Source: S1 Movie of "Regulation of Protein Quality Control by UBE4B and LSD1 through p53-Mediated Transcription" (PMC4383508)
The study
The authors use C. elegans that make a human ALS-linked mutant protein, SOD1 G85R, in their neurons. SOD1 G85R misfolds and aggregates. They mutagenised these worms with EMS, looked for genes that change how the animals are affected, and followed up the genes in worms, flies and mammalian cells.

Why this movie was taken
It compares the movement of a worm from the parental SOD1 G85R strain with that of a worm from M1, a strain isolated from the mutagenesis that carries the same transgene plus mutations in spr-5 (R646Q) and ufd-2 (W824X). The animals are age-matched day 1 adults, recorded with a Leica M165 stereoscope. No fluorescent marker is described for this movie. It opens with a text title card. The caption says the two worms are shown side by side; the last frame is one undivided field, without labels, so which animal is which is not certain. Frame interval, playback speed and scale are not given.

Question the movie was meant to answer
How does each of the two animals move, and do they differ?

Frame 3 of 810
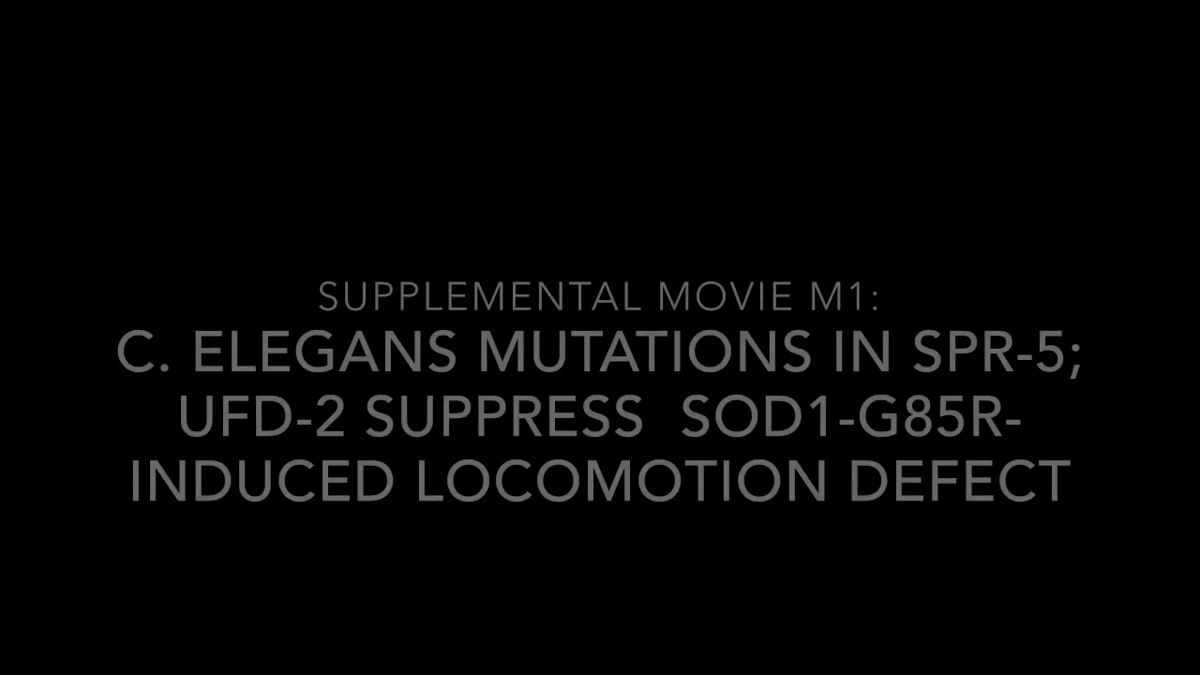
The system is the crawling circuit of an adult C. elegans, burdened with a misfolding protein. In healthy worms, command interneurons select forward or backward movement, cholinergic motor neurons contract body-wall muscle on one side, and GABAergic neurons relax the opposite side. Proprioceptive coupling passes each bend along the body, so a dorsoventral wave pushes the animal along.

Here the neurons make human SOD1 G85R. In earlier worm work this protein aggregated in neurons, impaired synaptic function and slowed movement, so the weak point is probably neuronal drive rather than muscle. M1 keeps the transgene but carries mutations in spr-5, which encodes an LSD1-type histone H3K4 demethylase, and ufd-2, a ubiquitin-chain-extending E4 ligase that works with CDC-48/p97. The W824X stop probably removes UFD-2's C-terminal catalytic U-box. Altered chromatin or ubiquitin handling could let neurons cope better with SOD1, but movement alone cannot reveal the mechanism, and other EMS mutations might contribute.

No animal is visible yet, so neither worm's motor state can be judged. The title card says the mutations suppress the SOD1 locomotion defect; that is the authors' conclusion, to be tested against each worm's bending and travel.

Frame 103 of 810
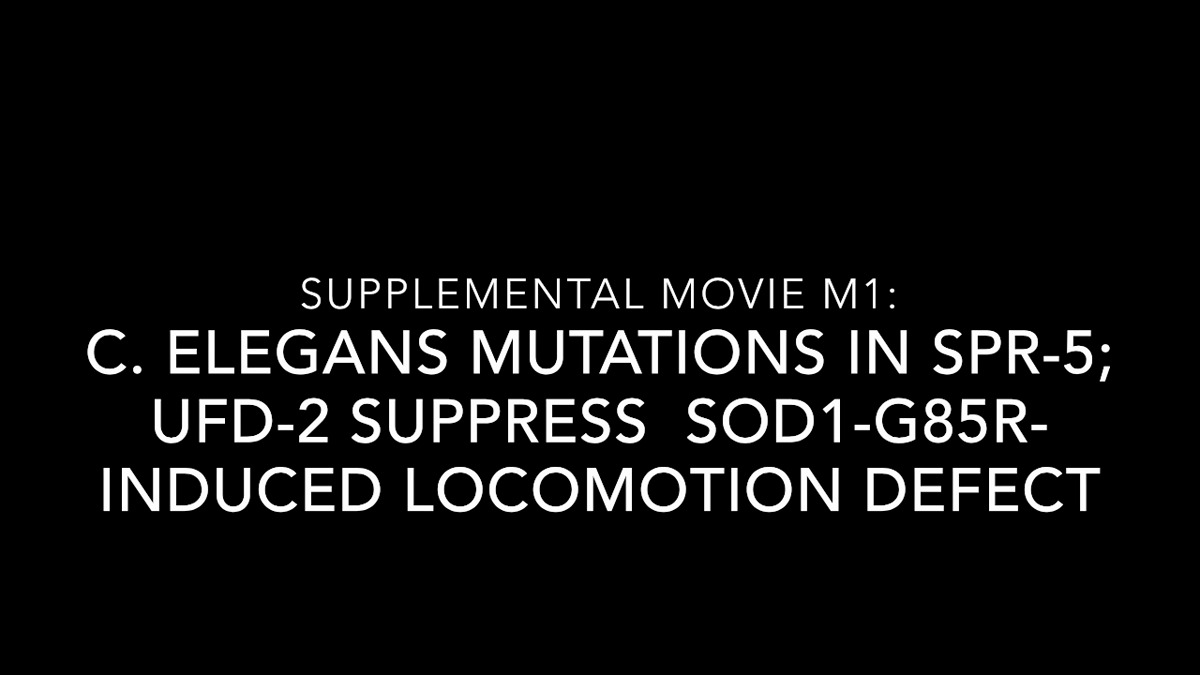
Neither worm has appeared yet, since the title card still fills the movie, so this interval says nothing about how SOD1 G85R affects neurons or crawling.

The card's word "suppress" is a genetic claim: M1 should move better although its neurons still carry the SOD1 transgene. Because M1 carries both the spr-5 and ufd-2 mutations, comparing it with the parental strain can test their combined effect but cannot show what each contributes. Without a non-transgenic worm, it also cannot show whether any rescue is complete. Better movement could come from less toxic SOD1, including lower transgene expression, or from a motor circuit that works better despite the same load.

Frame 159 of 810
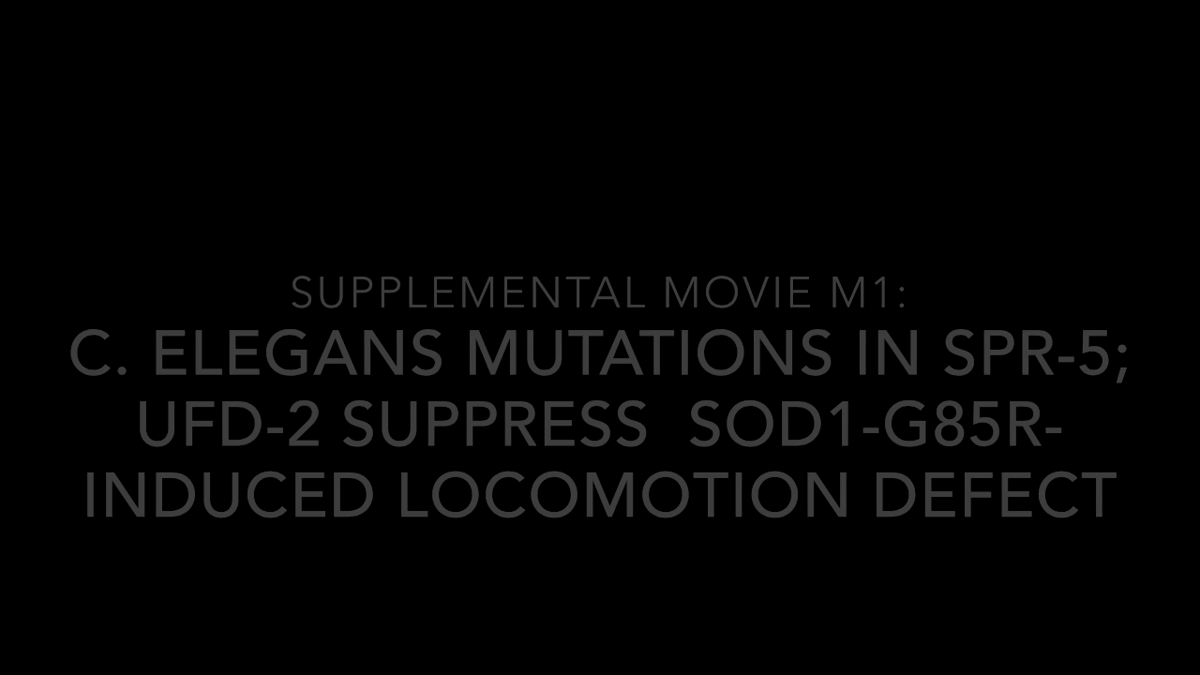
Neither worm has come into view: the title card is only now fading out, so the motor circuit's state under SOD1 G85R is still unknown in both animals.

When the worms appear, the form of any defect will matter as much as speed. If SOD1 G85R weakens motor neuron output, the affected worm should make shallow or slow bends that fade before reaching the tail. If it mainly disturbs the interneurons that start and maintain crawling, bends could look normal but come in short bouts broken by pauses or reversals. A worm that bends well yet gains no ground would point instead to poor coordination or poor grip on the agar. Healthy C. elegans also switch between roaming and dwelling, so with one animal per strain, a brief pause alone would be weak evidence of neuronal toxicity.

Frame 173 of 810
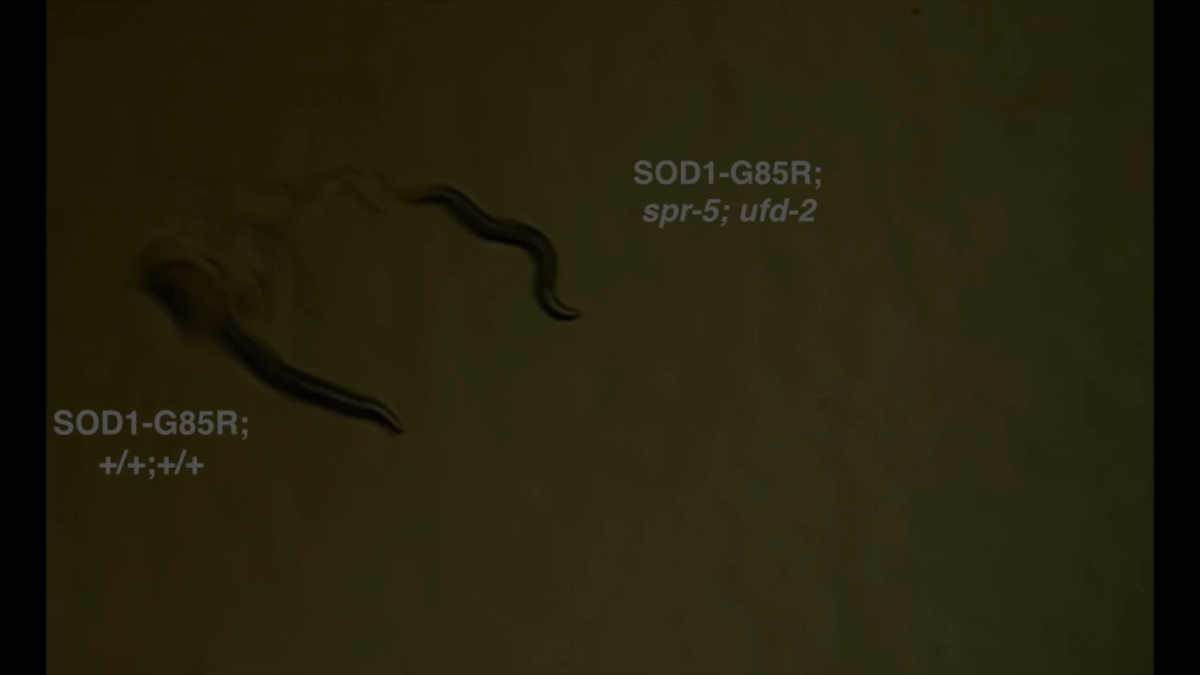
The two worms' motor circuits already appear to be in different states. The labels now identify the animals, settling which is which. The M1 worm (spr-5; ufd-2) holds alternating bends along its whole body, the posture expected when dorsal and ventral muscles contract in antiphase. A faint wavy groove in the agar runs from its rear back toward the disturbed patch beside the parental worm, so M1 has probably crawled away from there, leaving its body wave pressed into the surface.

The parental worm (+/+;+/+) lies nearly straight, with only shallow curvature in its visible part and no comparable track ahead of it. A crawling worm normally carries more than one bend at every phase of its cycle, so this posture fits weak motor neuron output under SOD1 G85R. It could also be resting, or hampered by the uneven agar at one end. This is the first view, so neither animal's speed is known yet.

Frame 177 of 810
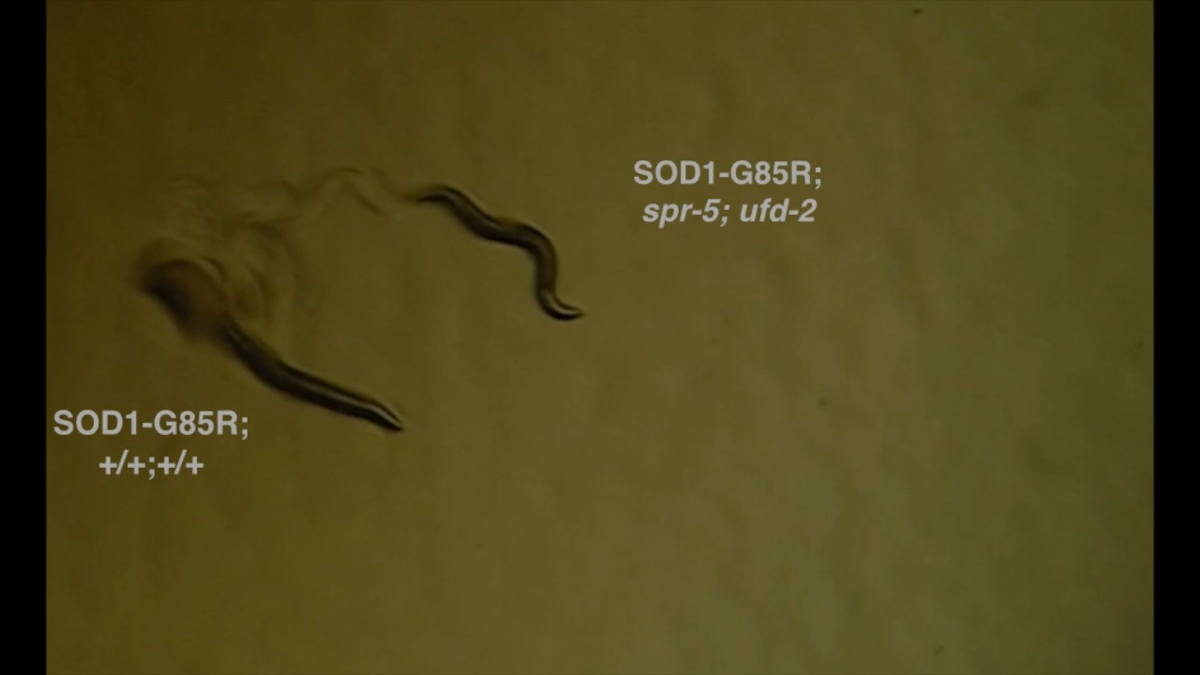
The M1 motor circuit is probably driving slow forward crawling, although this interval is too short to show a full bend cycle. Its leading tip and its tail both edge forward by a small fraction of body width while the alternating bends keep their shape. This fits a worm sliding along its own wave, away from the track behind it, and suggests the leading end is the head.

The parental worm makes no clear progress. Its free tip straightens very slightly, perhaps a weak head or tail movement, but no bend travels along the body, so some local muscle control may remain without a propagated wave. The shift is too small to be sure, and the brightening is only the movie's fade-in. Its other end still lies in the disturbed patch, possibly food or agar left where both worms were placed, which could hinder it. Weak neuronal output under SOD1 G85R remains plausible but unproven.

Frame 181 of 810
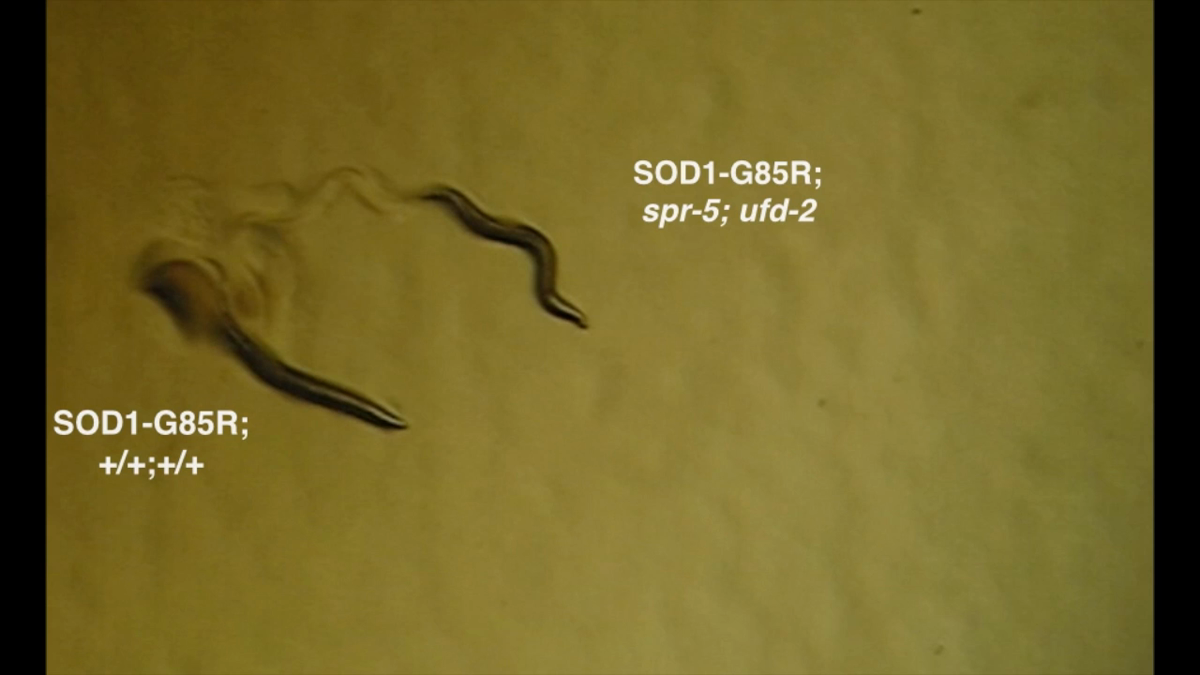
The M1 worm is starting the next bend of its body wave. Its leading tip swings steadily from one side of its path toward the other, unbending the sharp curve just behind it, while the bends farther back hold their shape and the tail slides slightly forward along the track. This strengthens the view that the leading end is the head. In C. elegans, head motor neurons such as SMD and RMD swing the head from side to side, and stretch feedback passes each bend backward. M1's neurons can therefore probably switch dorsoventral drive, though this bend has not yet travelled down the body.

The parental worm's free tip keeps turning slightly in the same direction, so its small movement is probably real and active. The rest of its visible body stays put, with no travelling bend. Some local muscle control seems to survive under SOD1 G85R, while propagation or drive may be weak; resting, or drag at its other end, remains possible.

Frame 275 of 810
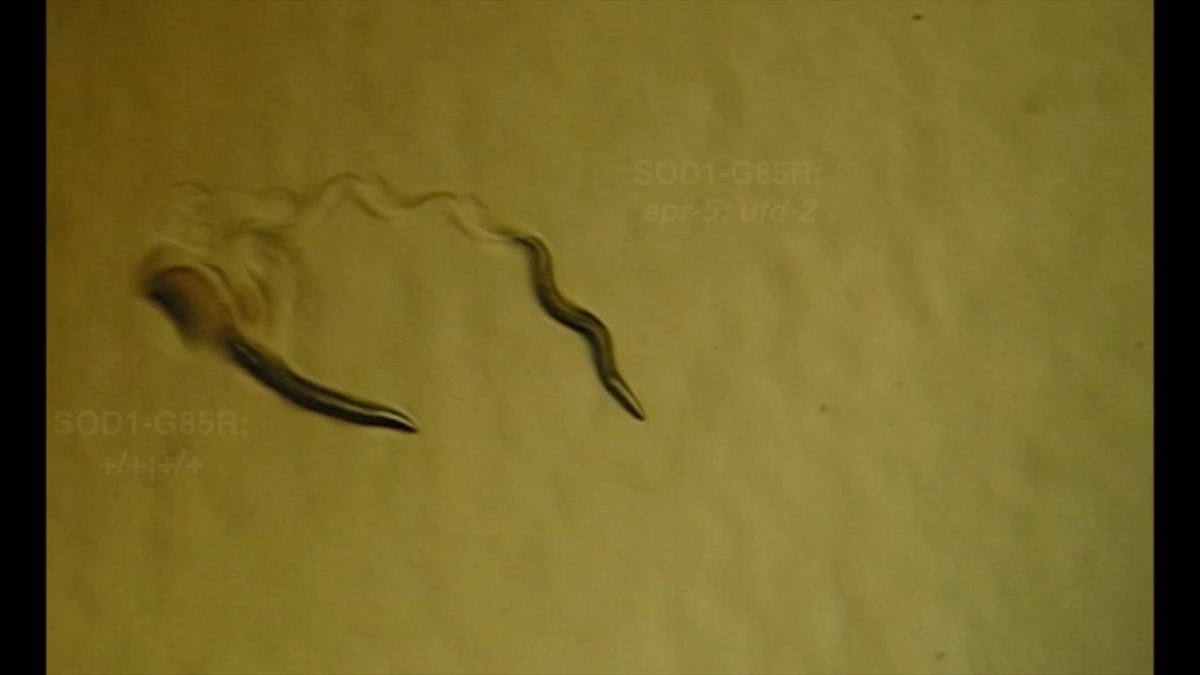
The M1 worm's motor circuit now completes the step left open earlier: bends made at the head are passed back to the tail. Its head swings to one side and then the other, and each bend stays almost fixed on the agar while the body slides through it. The tail follows the same path, extending the groove, and the worm gains nearly half a body length. This shows coordinated forward crawling despite the SOD1 G85R transgene.

The parental worm is not simply resting. Its free tip, probably the head, curls to one side, making a shallow S-shape with the region behind it, then swings back across and straightens. The bend does start to travel: it passes back over roughly the front third of the body, then flattens out before reaching the middle, and the tip gains only about a twentieth of a body length while the other end stays in the disturbed patch. Head motor neurons and muscle therefore still work, and relay begins, but body motor neurons probably fail to sustain the bend. Drag in the patch could contribute.

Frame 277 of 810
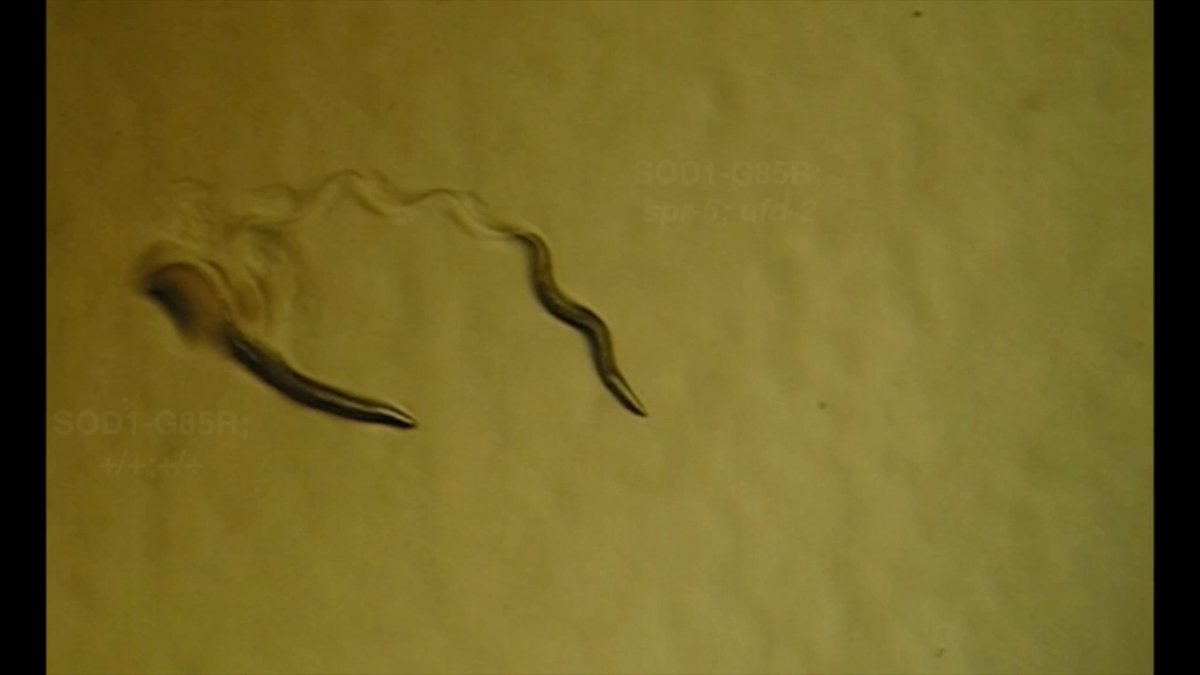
Neither worm's motor state visibly changes over this very short interval. Both animals shift slightly together with the groove and the disturbed patch on the agar, so that movement belongs to the plate or camera and is not crawling.

Once this shared shift is discounted, the parental worm's free tip and shallow body curve stay where they were, and no new bend forms. The M1 worm keeps its alternating bends, and its tail stays at the end of the groove. Its head tip may lean slightly to one side, possibly the start of another head swing, but the change is too small to call.

A motionless moment this brief does not show that the parental circuit has stopped, nor that M1 has paused. The contrast between the strains still rests on the earlier, longer interval, in which M1 passed bends all the way to its tail and the parental worm's one bend faded in the front part of its body.

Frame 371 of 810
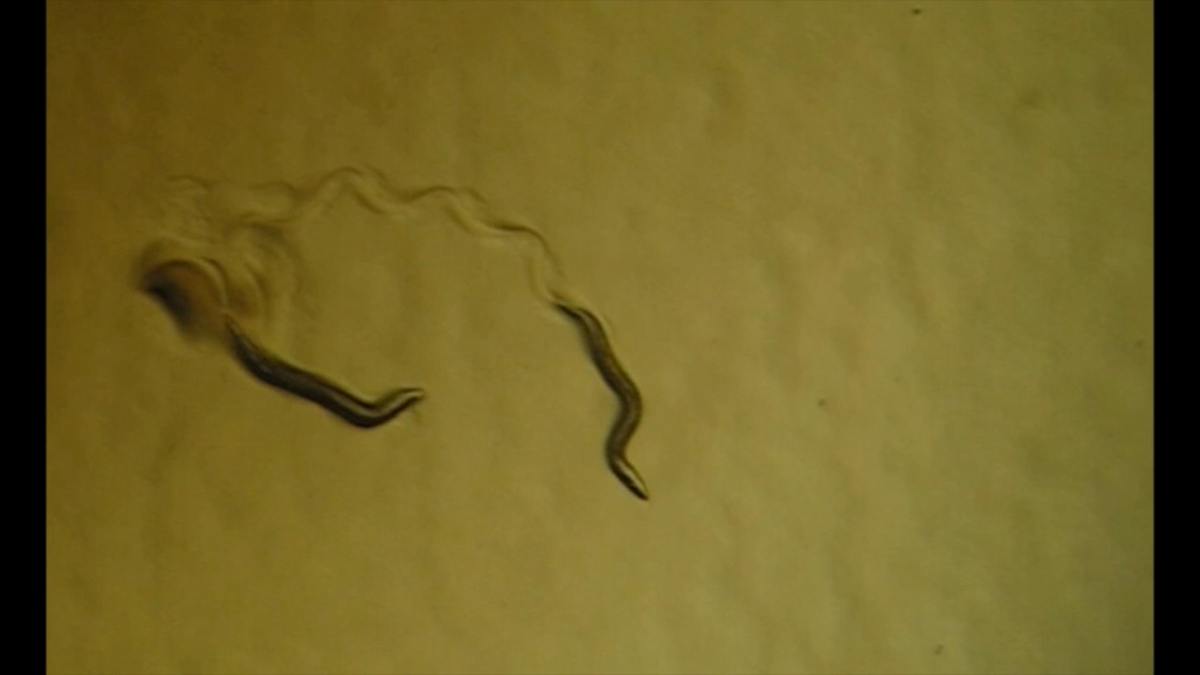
The M1 worm keeps its crawling rhythm: its head swings to one side, then back toward the other, and the body feeds through the bend this leaves behind. Its tail follows into the same path and lengthens the groove as the worm gains roughly a third of a body length. Dorsoventral alternation, relay along the body and thrust therefore remain coupled.

The parental worm shows more motor capacity than before. Its presumed head first makes a small, brief dip to one side and straightens, then curls the other way into a tight hook before the tip opens outward, leaving a deep bend just behind it. That bend shifts back only slightly and the rear stays at the edge of the disturbed patch, so the animal gains only about a twentieth of a body length, nearly all of it as the hook opens at the end. Strong local contraction makes general muscle failure unlikely, and normal muscle structure was found in earlier work on SOD1 G85R worms (PMC2621352). SOD1 G85R probably limits the relay of bends through body motor neurons, or how often strong swings start, but drag at the rear could also stall the wave.

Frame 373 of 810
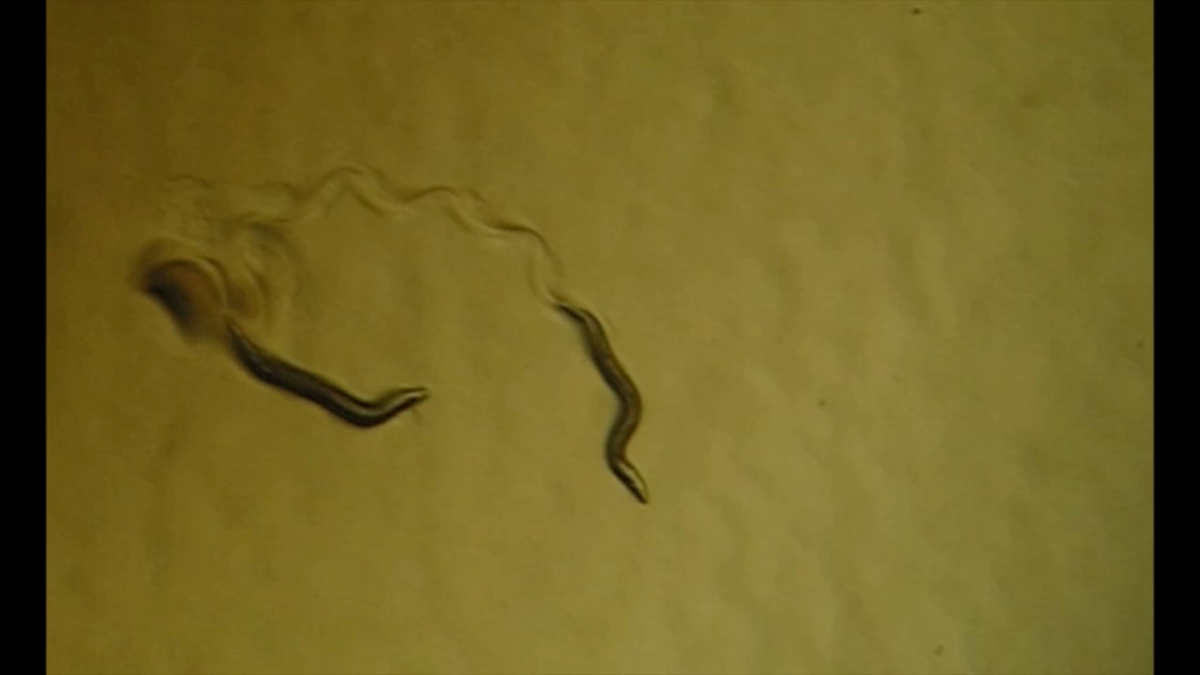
The parental worm's head is probably still opening out of its hook: the tip reaches outward by a small fraction of a body width while the deep bend just behind it stays where it was. The agar groove stays almost fixed and does not shift along with the tip, so this small reach is probably the worm's own movement. It continues the uncurling seen just before, as expected if head muscle on the inside of the hook is relaxing or the opposite side is contracting. The rest of the body and the rear do not follow, so there is still no sign that the bend is being relayed backward under SOD1 G85R.

The M1 worm keeps its alternating bends, and its head tip edges forward very slightly along its path, consistent with continued crawling. The interval is too short to show a bend travelling or stalling in either animal, so it neither strengthens nor weakens the case for a relay defect.

